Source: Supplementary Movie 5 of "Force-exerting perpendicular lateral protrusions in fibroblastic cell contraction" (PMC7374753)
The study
The authors culture cells on suspended networks of fine, fibronectin-coated polystyrene fibres that imitate aligned extracellular matrix. They film how cells interact with the fibres. Because the fibres can bend, they also serve as force sensors.

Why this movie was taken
It is one of a set filming different cell types on aligned fibres, to compare their behaviour. This one shows immortalised mouse embryonic fibroblasts (MEF), with no drug or genetic treatment mentioned. It is a single-panel, transmitted-light (apparently phase contrast) time-lapse without fluorescent markers. According to the methods, parallel fibres about 250 nm thick lie 8–10 µm apart across thicker supporting fibres (over 1 µm) spaced 350 µm apart; the two bright, near-vertical bars are probably these supports. The printed clock runs from 0 to 30:01.818, which we read as about 30 min, although the caption says hours:minutes:seconds. Arrows are the authors' annotations. Scale bar 50 µm.

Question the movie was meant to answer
What do the edges of a mouse embryonic fibroblast on parallel fibres do over time, and does anything change in the fibres around it?

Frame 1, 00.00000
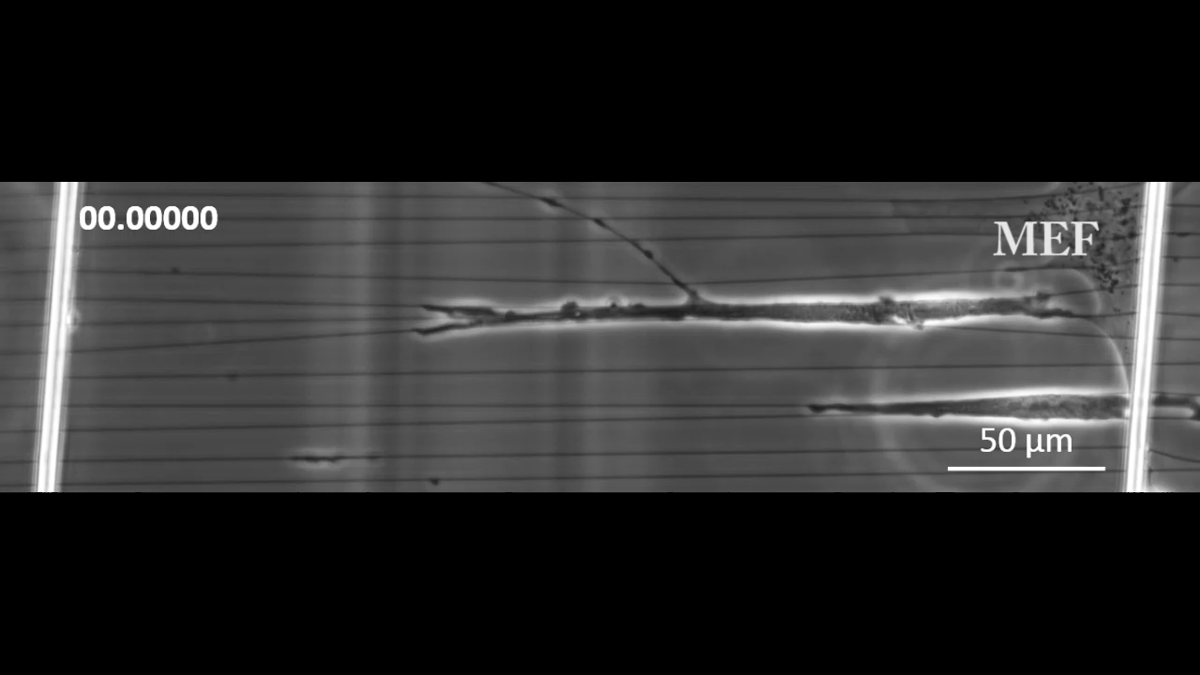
Fibroblasts here hang in fluid on fibronectin-coated fibres, so they can attach only along these thin lines. In fibroblasts generally, integrins bind fibronectin and cluster into adhesions, actin polymerisation pushes the edges forward, and myosin II contracts the actin bundles linking the adhesions. On a bendable fibre that contraction can show as deflection, so the movie can follow protrusion and pulling together.

The upper cell is already spread and strongly polarised along the fibres, a spindle about 200 µm long. Its end far from the nearer support forks onto two fibres, straddling a bare third one, and its other end also divides, so it probably anchors mainly at its tips. It is probably already pulling: at the fork the slanting fibre lies about 5 µm, and the other prong's fibre about 4 µm, inward of a straight line between supports. The fibres are evenly spaced beyond the far support, and a cell-free fibre beside the cell is straight, so uneven spinning explains this poorly.

A thin, beaded strand leaves the cell's flank obliquely, across the fibre direction. It may be a lateral protrusion, a retraction fibre or a displaced scaffold fibre carrying material; one frame cannot decide. A second elongated cell lies against the support and appears to continue beyond it; two fibres converge on its tip. The frame establishes alignment and probable tension, but not which edges are advancing.

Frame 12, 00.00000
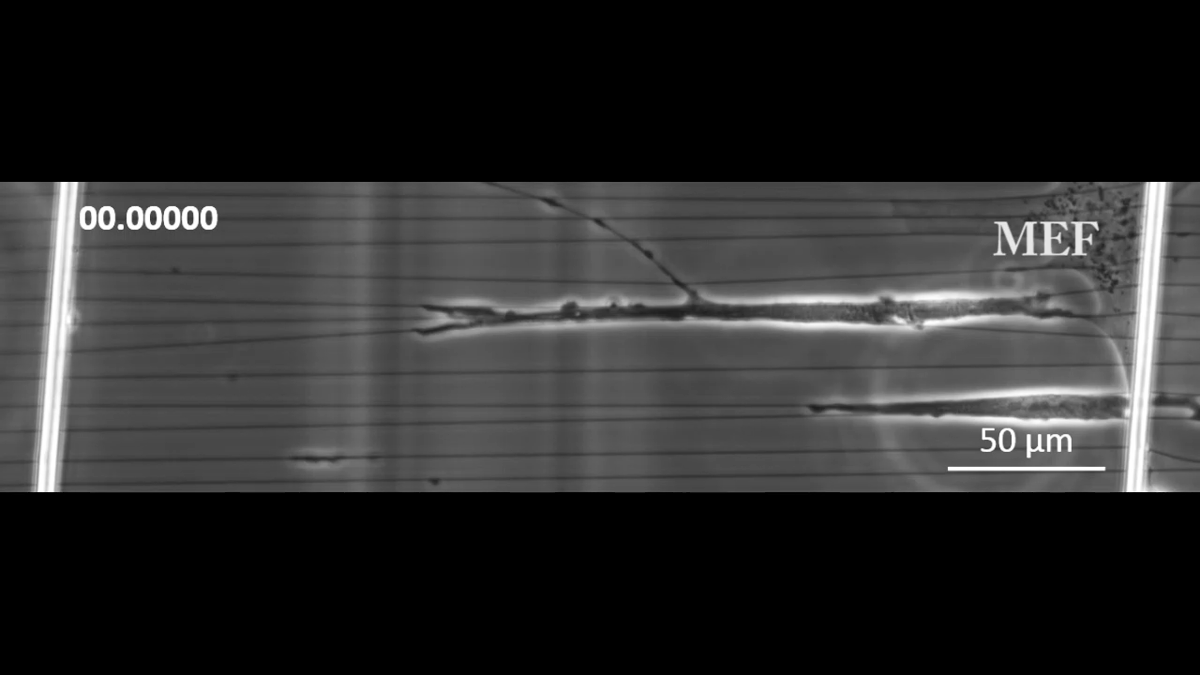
Neither fibroblast has visibly changed: the forked tips, the beaded strand on the upper cell's flank and the fibres around both cells all keep their positions. The printed clock has not advanced either, so this is probably the opening time point held on screen. The stillness therefore cannot tell us whether the adhesions are stable, whether protrusion has paused, or whether contraction and fibre stiffness are in balance. It does give a fixed starting position for the tips, the strand and the slanting fibres, against which later advance, retraction or fibre deflection can be judged.

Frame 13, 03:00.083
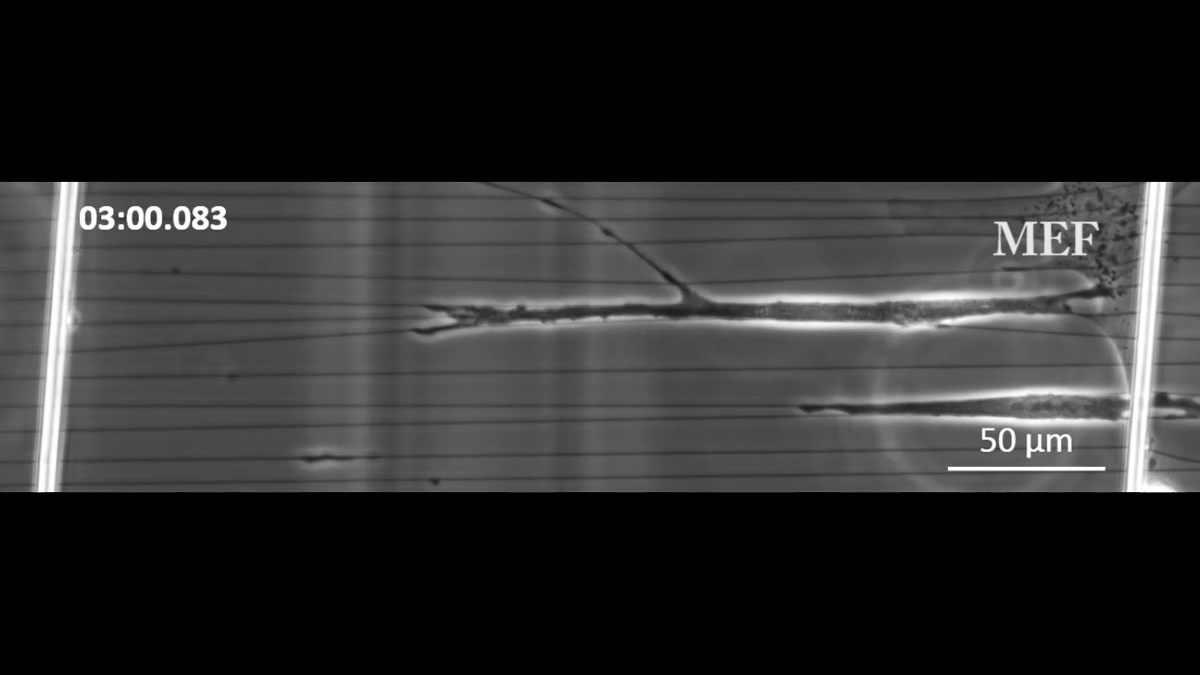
The upper fibroblast is now extending asymmetrically. Its end nearer a support has pushed one prong roughly 20 µm further along a fibre, while the opposite forked tips have barely moved. That tip is probably advancing by actin polymerisation, with new integrin adhesions to the fibronectin holding it; cytoplasm flowing into the prong could also contribute. With the far tips still anchored, the cell has lengthened rather than moved as a whole.

On the flank, the base of the oblique strand has broadened into a wedge continuous with the cell body, and the beads along the strand have shifted. The second fibre out from the body has bent about 1 µm toward the cell, most where the strand crosses it, while a cell-free fibre beside the cell has not moved. The strand therefore probably grips that fibre and transmits tension, which makes an inert scaffold fibre carrying debris less likely.

The second cell's free tip has crept forward by a few micrometres. The slanting fibre near the far support keeps its angle, so there is no clear change in pulling at that end.

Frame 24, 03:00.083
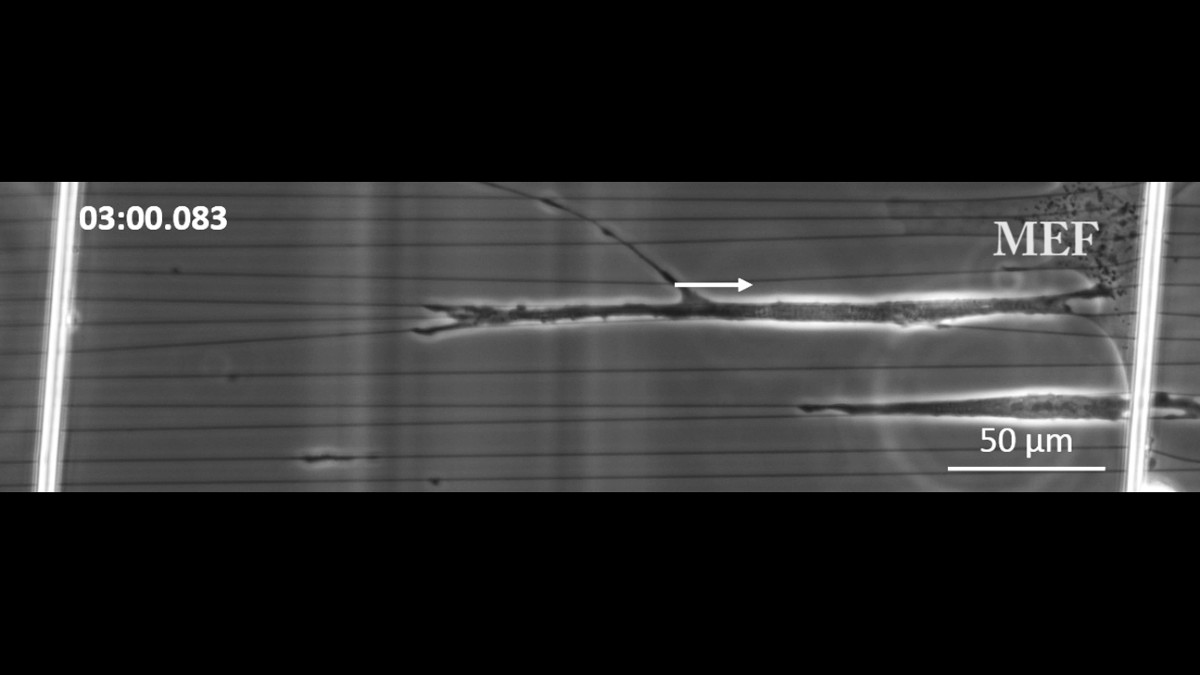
Neither fibroblast has visibly moved, and the clock is unchanged, so this is the same time point held while the authors add an arrow. The stillness says nothing about whether adhesion or contraction is steady. In this set of movies the authors' arrows mark lateral protrusions; this one starts at the strand's base and ends beside a flank that is still smooth, so it probably marks a site to watch rather than a direction of travel.

The held view does show that the strand merges smoothly with the cell body through a triangular web, as expected if membrane and cortex are continuous between them. The strand crosses several fibres, and the nearest is bent toward the cell with its apex at the crossing. It lies about 6 µm inward of a straight line between its ends at the two supports, and was already bent this way at the opening. The web probably adheres there and holds the fibre under tension, although the frames do not show how that bend arose.

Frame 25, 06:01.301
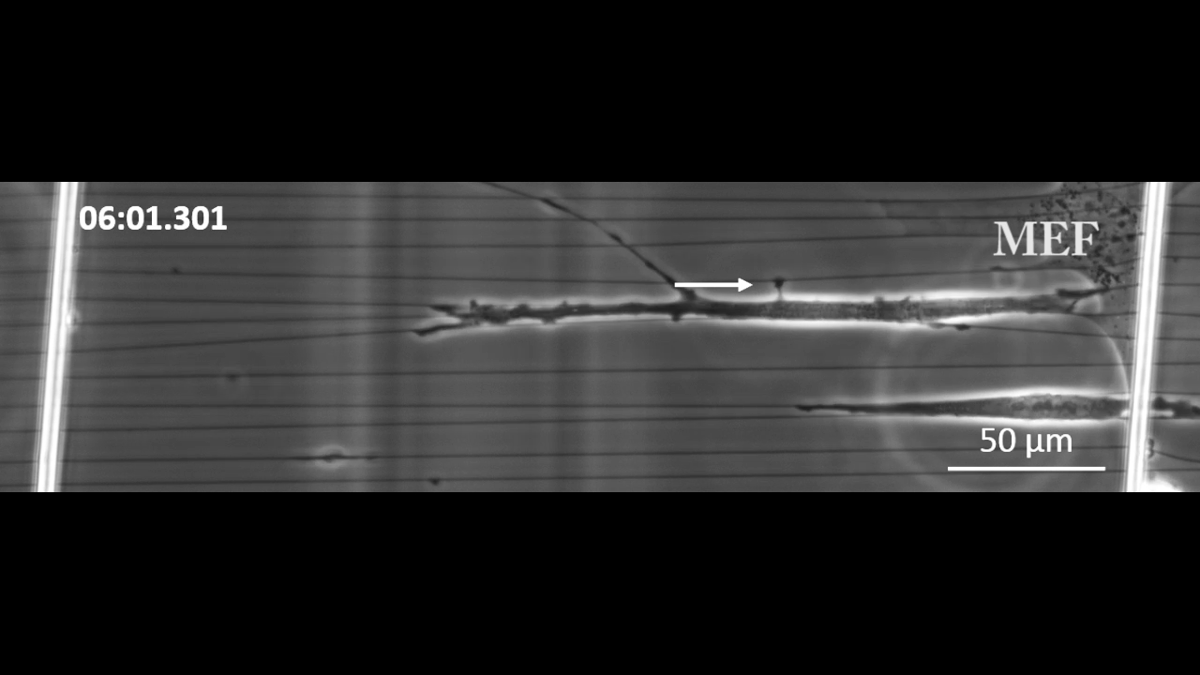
The upper fibroblast has begun to probe sideways as well as along its axis. A short, thin stalk with a darker, broadened tip now stands on its flank just ahead of the arrow, where the edge was smooth three minutes ago; this is the lateral protrusion the authors point out. It spans roughly 6–8 µm and appears to reach the neighbouring fibre. Actin polymerisation probably pushed it out, and the wide tip suggests that it is spreading or adhering on fibronectin there. That fibre has not clearly moved, so the protrusion is not visibly pulling yet.

The web at the oblique strand's base has narrowed, so membrane or cytoplasm has probably drawn back there. The strand nevertheless seems to keep pulling: the second fibre out has bent another 0.7 µm toward the cell at its crossing. The prong near the support has also thinned, weakening the case for steady advance at that end. The forked tips and the fibres running to the far support have barely moved, so anchorage there appears steady.

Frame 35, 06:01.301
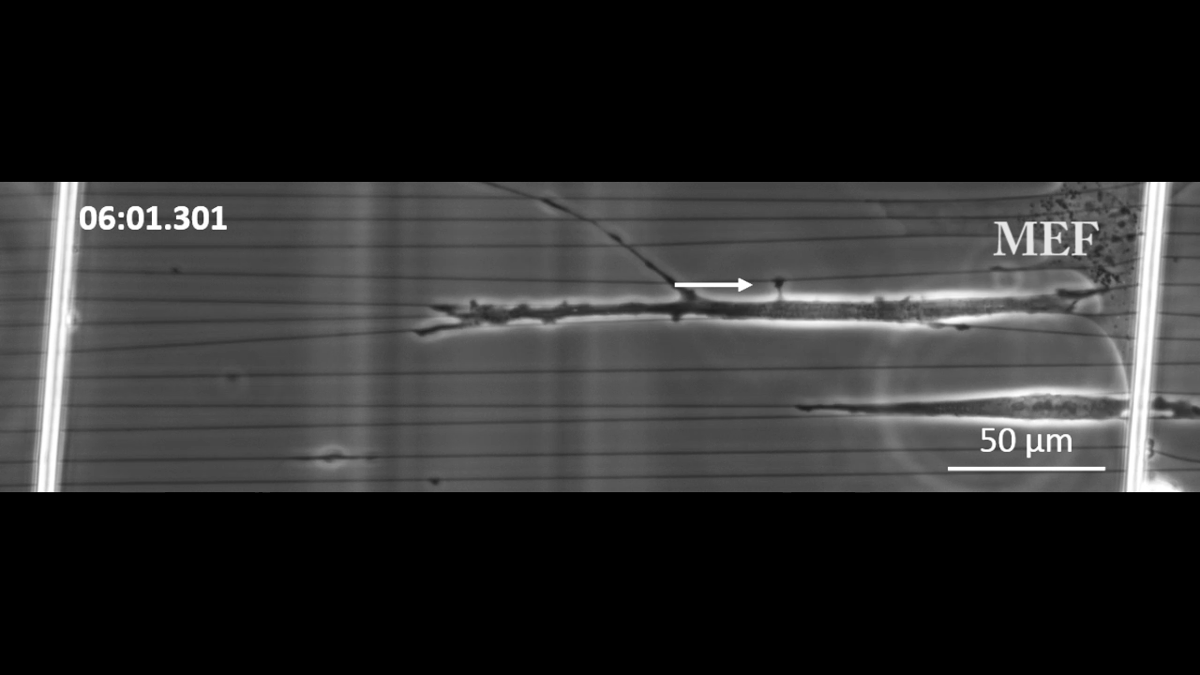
Neither fibroblast has visibly moved, and the clock is unchanged, so this is the same time point held on screen. The stillness does not show that the lateral protrusion has stalled or that its adhesion is stable.

The held view does clarify how the protrusion meets the neighbouring fibre. Its tip is a small wedge, broadest against the fibre and narrowing to a thin, paler stalk at the cell flank. That shape fits membrane spreading along fibronectin, probably through integrin adhesion and local actin assembly, though a swollen tip merely resting there could look similar.

The fibre runs nearly level up to the contact and then slopes away from the cell beyond it. It already had this shape at the opening, before the protrusion existed, so the protrusion did not make the bend; the web at the oblique strand's base is the likelier holder. Any new deflection centred on the tip would point to pulling by the protrusion.

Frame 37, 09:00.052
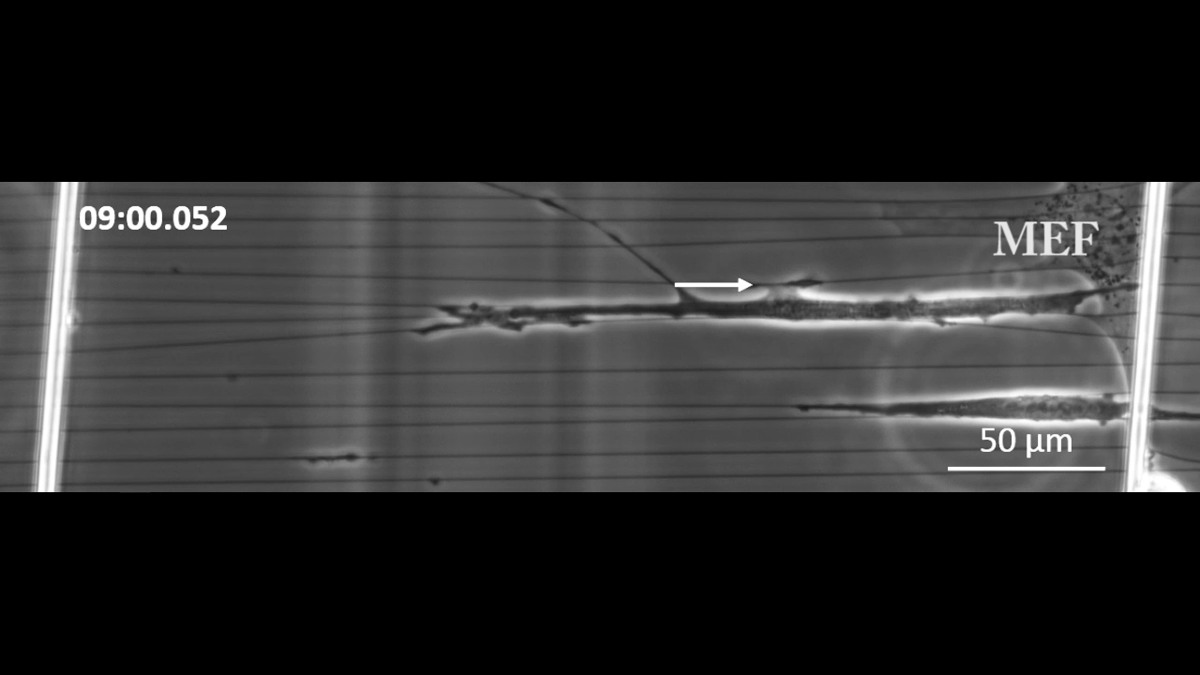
The upper fibroblast has turned its thin lateral stalk into a wider bridge to the neighbouring fibre. The stalk, about 1 µm wide three minutes ago, is now a pale, thin web with a base of roughly 9 µm. The tip has lengthened along the fibre from about 4 to about 11 µm toward the nearer support; the arrow partly covers the other side. Actin polymerisation is probably widening the web and driving this spreading along fibronectin, with integrin adhesions holding it; cytoplasm flowing in could also thicken the tip. Elongation along the fibre argues against a tip merely resting there.

The protrusion has probably begun to pull. That fibre now lies about 1 µm closer to the cell, both at the contact and nearly 40 µm beyond it toward the nearer support, having stayed still for the first six minutes. Beside the oblique strand it has not moved, and a cell-free fibre on the other flank is unchanged.

The prong near the support has advanced about 10 µm and now reaches the support, so its earlier thinning did not mean it had stopped. One fork prong has drawn back slightly; the other still anchors the cell.

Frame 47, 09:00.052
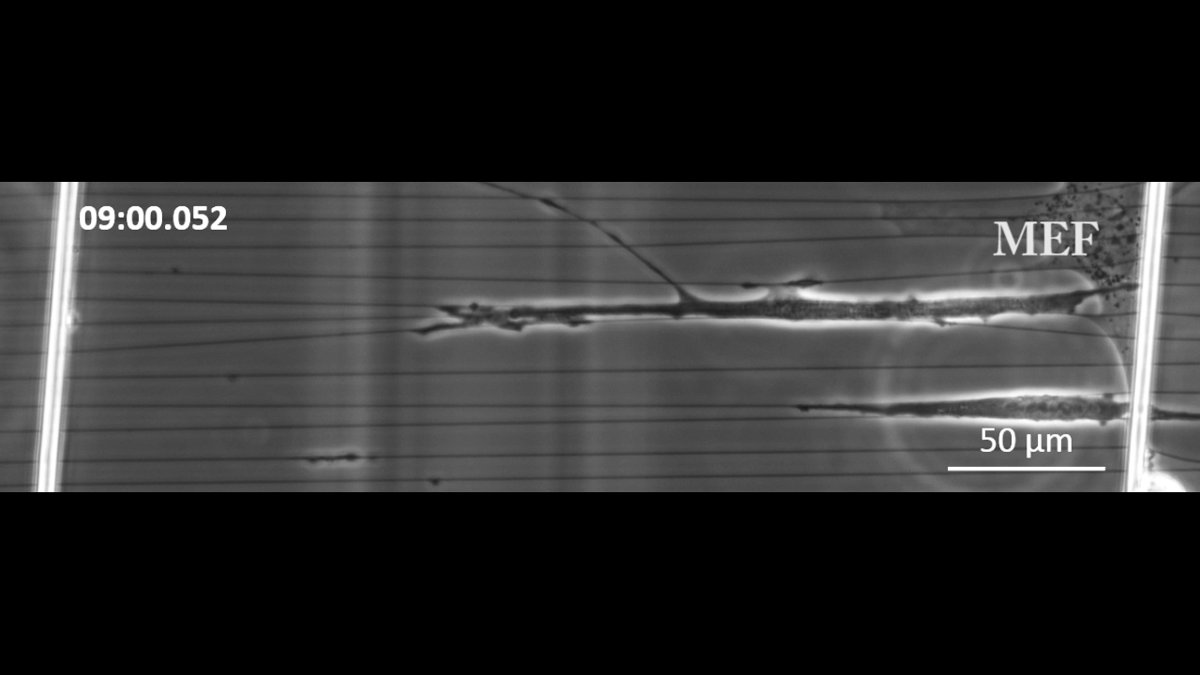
Neither fibroblast has visibly moved and the clock is unchanged, so the same time point is being held and the stillness says nothing about adhesion stability.

With the arrow gone, the upper fibroblast's lateral protrusion appears to hold the neighbouring fibre at two places. A dark thickening about 5–6 µm long sits on the fibre at the web's edge nearer the oblique strand, in addition to the longer tip already described. Membrane has probably spread along fibronectin in both directions from the original contact, leaving the thin, pale web between two thicker ends. Debris on the fibre could look similar, and the arrow may have hidden it earlier, so its time of arrival is unknown.

The fibre now lies closest to the cell near the protrusion rather than at the strand, where it was most bent before contact. That shift of the apex favours pulling by the protrusion, though the strand's web still holds part of the bend.

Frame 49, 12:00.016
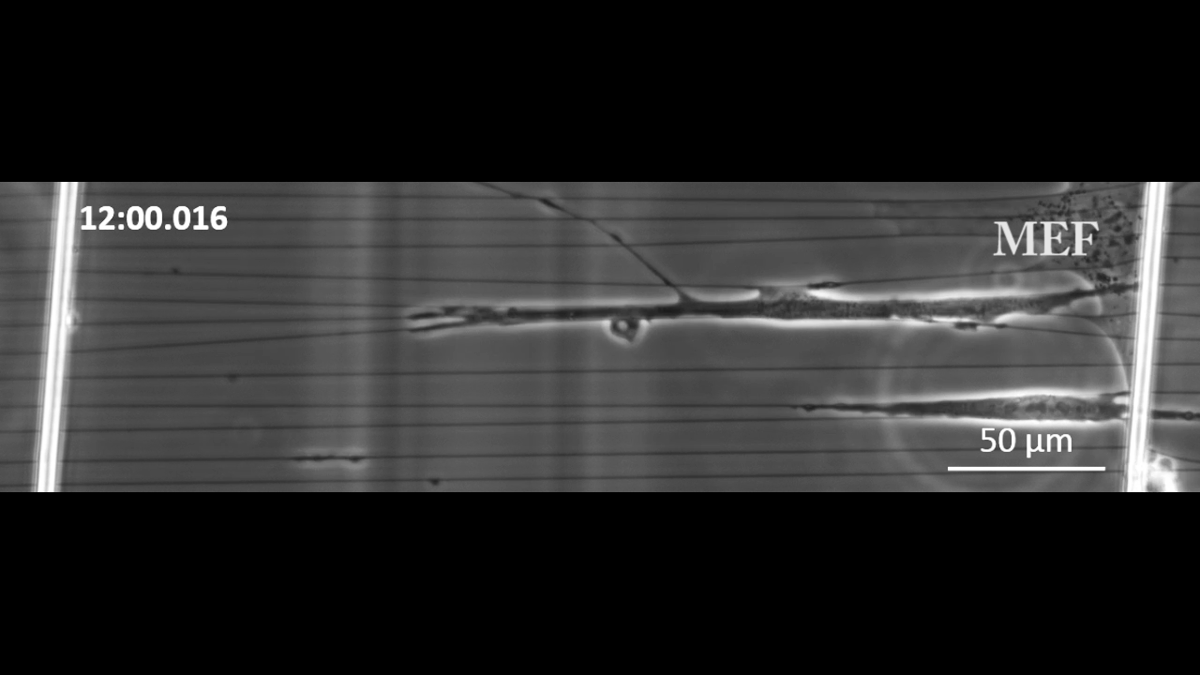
The upper fibroblast is consolidating its lateral protrusion. The web, pale three minutes ago, is now dark and granular, so thicker cytoplasm, perhaps carrying organelles, has probably flowed in behind the first thin membrane. Its leading tip has spread about 6 µm further along the neighbouring fibre toward the nearer support, probably by actin assembly and new integrin adhesion. The thickening on the other side is no longer distinct and may have merged into the web. That fibre lies another 0.6 µm or so closer to the cell on both sides of the protrusion, while a cell-free fibre on the other flank has not moved, which strengthens the case for inward pulling.

On the opposite flank, a small spur has given way to a 7 µm patch on the adjacent fibre, which already slopes toward the cell there. Lengthwise, the prong still reaches the near support. At the far end a new prong has run about 10 µm out along the middle fibre, previously bare, while the retracted prong's own fibre has lost its dark tip; the cell has changed tracks.

A round, refractile body, about 12 µm wide, now touches this second flank, nearer the oblique strand's base than the fork; it could be a bleb or a passing fragment.

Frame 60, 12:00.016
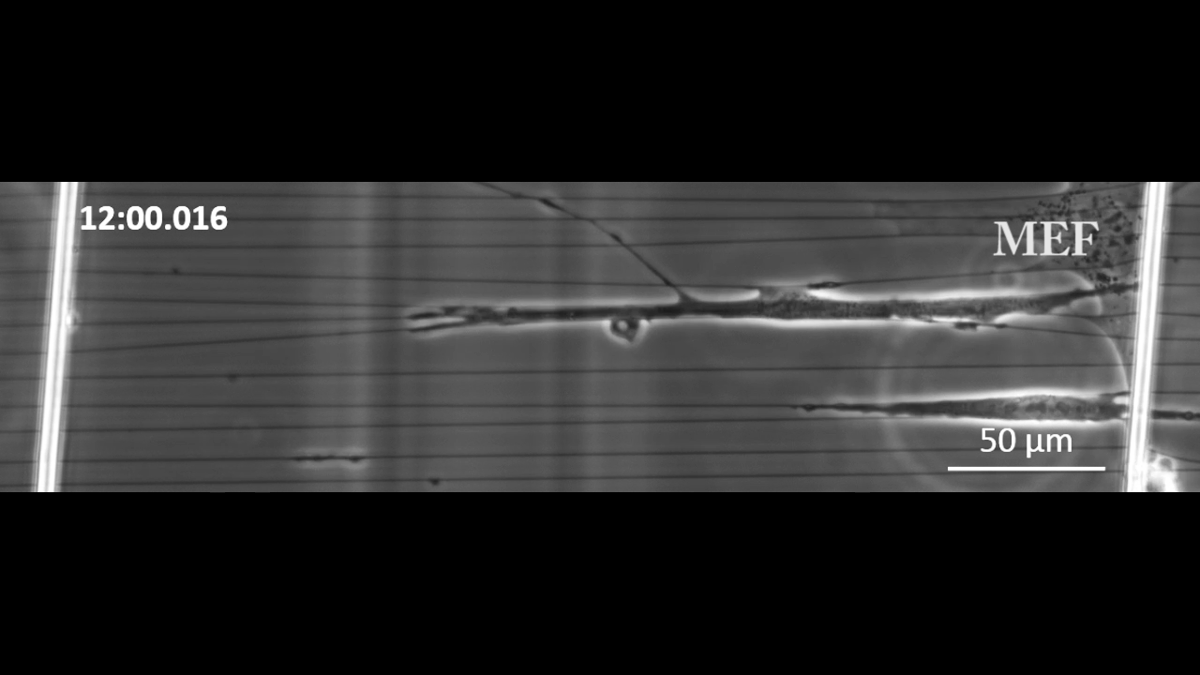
Neither fibroblast has visibly moved and the clock is unchanged, so this is the same time point held on screen; the stillness does not show that spreading or pulling has stopped.

The held view suggests that the upper fibroblast is drawing one fibre inward along much of its length. The fibre under its outer fork prong slopes toward the cell from the far support, by roughly 7 µm, and the fibre carrying the small flank patch slopes away again toward the nearer support, by roughly 4 µm. Their ends at the two supports line up with the general tilt of the fibres, and a short stretch of fibre shows against the flank at mid-body, so these are probably one fibre, held there about 8 µm off a straight path. That shape fits sustained actomyosin contraction through adhesions. The patch is therefore spreading along a fibre the cell already holds.

The refractile body's angular outline favours an attached fragment over a smooth bleb.

